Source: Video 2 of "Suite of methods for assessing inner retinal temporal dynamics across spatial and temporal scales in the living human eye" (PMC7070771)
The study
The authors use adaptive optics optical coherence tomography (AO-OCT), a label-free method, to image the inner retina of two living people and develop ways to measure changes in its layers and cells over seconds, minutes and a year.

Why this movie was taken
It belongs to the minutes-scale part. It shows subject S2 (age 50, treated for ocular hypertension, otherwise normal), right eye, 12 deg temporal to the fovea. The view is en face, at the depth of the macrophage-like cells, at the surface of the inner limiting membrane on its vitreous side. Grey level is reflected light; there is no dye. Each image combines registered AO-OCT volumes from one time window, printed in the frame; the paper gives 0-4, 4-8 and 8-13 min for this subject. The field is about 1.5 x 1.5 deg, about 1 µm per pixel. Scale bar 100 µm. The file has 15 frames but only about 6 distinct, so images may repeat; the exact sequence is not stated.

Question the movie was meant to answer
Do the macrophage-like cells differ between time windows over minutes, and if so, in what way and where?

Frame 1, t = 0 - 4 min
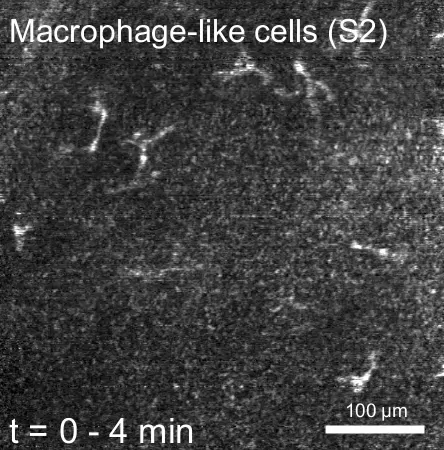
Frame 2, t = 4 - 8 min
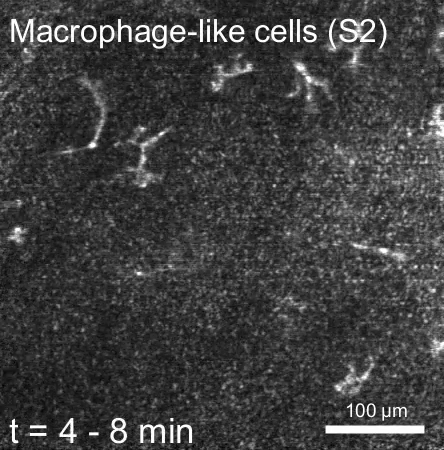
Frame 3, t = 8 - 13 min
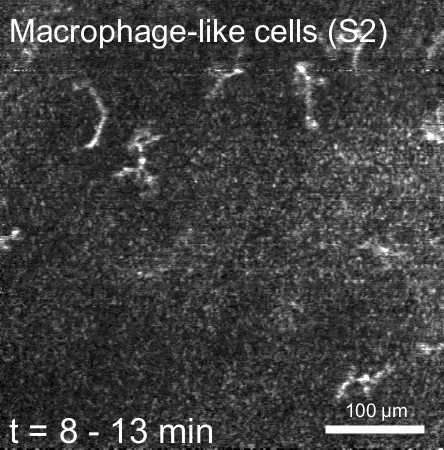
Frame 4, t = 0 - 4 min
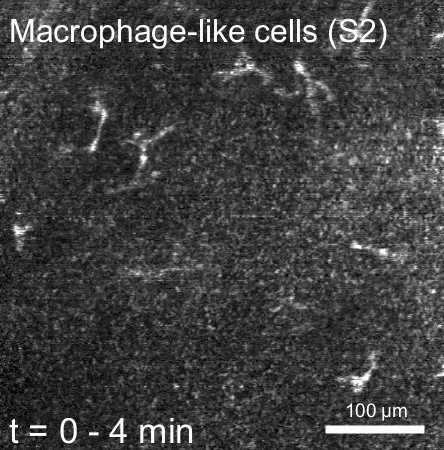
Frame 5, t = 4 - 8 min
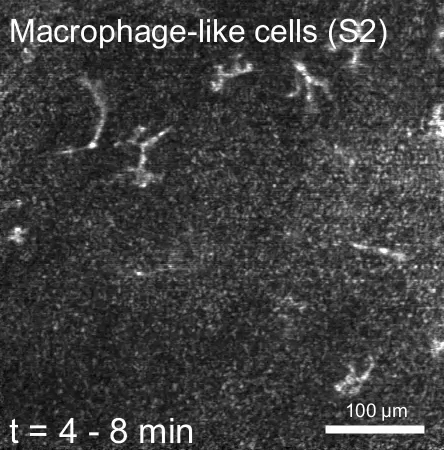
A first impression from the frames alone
A broad, bright cell or cell part appears at the edge and advances inward, apparently behind a thin arm. Seen: at 0-4 min this margin shows only a weak rim of brightness. At 4-8 min a broad bright mass lies there, with a thin broken arm reaching into the field. At 8-13 min the thin arm is no longer clear, and the brightest part of the mass lies roughly 7-10 µm farther in and lower. My notes missed this; the margin material they describe is lower down, near the lower-margin cell. Inference: a leading process followed by the bulk of the cell would suit migration, which the other cells do not show. It could also be a stationary cell, cut by the field edge, that spreads or tilts into the imaged depth.

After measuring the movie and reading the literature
Bright edge cell changes; crawling inward is unproven
One bright immune-like cell cut by the image edge is already partly visible in the first minutes and spreads inward over 13 minutes, but because the rest of it is out of view the images cannot tell whether it crawled or only changed shape.

The test that would settle this, a view beyond the right edge or depth data for each volume, cannot be run on the published material. What follows concerns one object, in one eye, in three images.

Macrophage-like cells on the inner retinal surface survey their neighbourhood by extending and retracting processes. The first reader saw one, cut by the field edge, appear and advance behind a thin arm, and suggested migration. The growth is real in the pixels: 92, 421 and 455 bright pixels in the three windows, with the visible centroid moving 6 px inward while interior background moves at most one.

Three details fail. A strong cap is already present at 0-4 min. The thin line is present at the same place in 3 of 3 windows. The brightest point switches by at least 13 µm to a spot near one that was already faintly visible, while material near the edge persists. The first window is also a poor baseline at this rim, since its background there barely agrees with the second window just below the mass.

Could a stationary cell that reshapes look like this once cut by an edge? I cut seven whole cells from both subjects by virtual edges. An inward centroid shift of 6 px or more occurred in 22 of 283 cuts, a fourfold growth in 11, steady inward movement in 9, and the shift together with a 13 px inward peak jump in 1. So reshaping can imitate the finding but seldom does, which counts against my own preferred reading. The comparison leaves out edge undersampling and the fact that this object was picked for being striking. Bright points of the whole cells stay within about 5 px in 5 of 7; in one cell the bright point jumps more than 30 px without the cell entering from anywhere.

I therefore favour process remodelling of a cell at or beyond the margin at about 50%, migration at about 20%, edge sampling at about 18% and tilt at about 12%. The outline change is seen; body position, cause and mechanism are untested. Reported speeds (maximum 2.0 µm/min) do not exclude migration, because the centroid rate is only about 0.7 µm/min.

The paper already plots this object: Fig. 6(a) shows rim, green and then blue farther in, and Fig. 6(d) marks it as active. Its text reports process motion over minutes without mentioning this cell. Migration of a minority of such cells is also already reported. The finding is an ordinary, already displayed instance with an undecided reading.

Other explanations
1. Whole-cell migration into the field, about 20%. For: a check as above; steady inward movement over 3 of 3 windows; a minority of such cells is reported to migrate. Against: no body or outer edge tracked, no clean withdrawal, cap and line already present. A peak jump of 13 µm over about 4.5 min (about 3 µm/min) exceeds the reported 2.0 µm/min maximum; the centroid rate, about 0.7 µm/min, does not, so speed does not exclude it.
2. Mainly edge sampling or registration, about 18%. For: window-1 rim noise and lost agreement below the mass; agreement of windows 2-3 also falls to 0.16 at y 146-190, x 432-443. Against: rim above the mass agrees at 0.75 and 0.70; windows 2-3 agree at 0.85 at y 190-330; the mass still changes from window 2 to 3.
3. Tilt or depth change of a stationary cell, about 12%. For: one depth only. Against: neighbouring texture is stable; no depth data to decide.

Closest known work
Nearest opened: PMC7070771 (source). Same object plotted in Fig. 6(a,d); process motion over minutes reported; this cell not discussed. What is left as new is only the measured growth of one cut cell.
PMC11377362 (review, passages opened): cites Migacz et al.: projections constantly extend and retract; cell motion in bursts, 0.23 ± 0.29 µm/min, maximum 2.0 µm/min. Differs in that cells themselves were tracked. Original not read.
PMC9329361 (passages opened): cites Migacz 2022 for a minority of cells that migrate farther, and Hammer et al. 2020 on human macrophage dynamics; neither original was read.
PMC12834827 (review, passages opened): cites Rui et al. on human microglial and macrophage-like movement; original not read.
PMC7556865 (passages opened): mouse, label-free immune cell motility and infiltration; differs in species and inflammation.

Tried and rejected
Compression: rejected, five copies agree to 0.2 px. Drift: 0-1 px in interior tiles and beside and above the mass; not testable inside the mass. A wider view in Video 4 or Fig. 8: none. My earlier statement that bodies stay within 3 px rested on three chosen cells; with all seven measured it holds for 4 of 7 (5 of 7 within about 5 px) and is withdrawn as a general rule. My earlier argument that reshaping alone makes such a shift expected is also withdrawn: it can (22 of 283 cuts) but seldom does. Left-margin cell of S2: centroid moves outward 17.8, 16.4, 10.2, peak by 3 px, so margin objects do not all move inward. Two guessed PMC ids were not available.

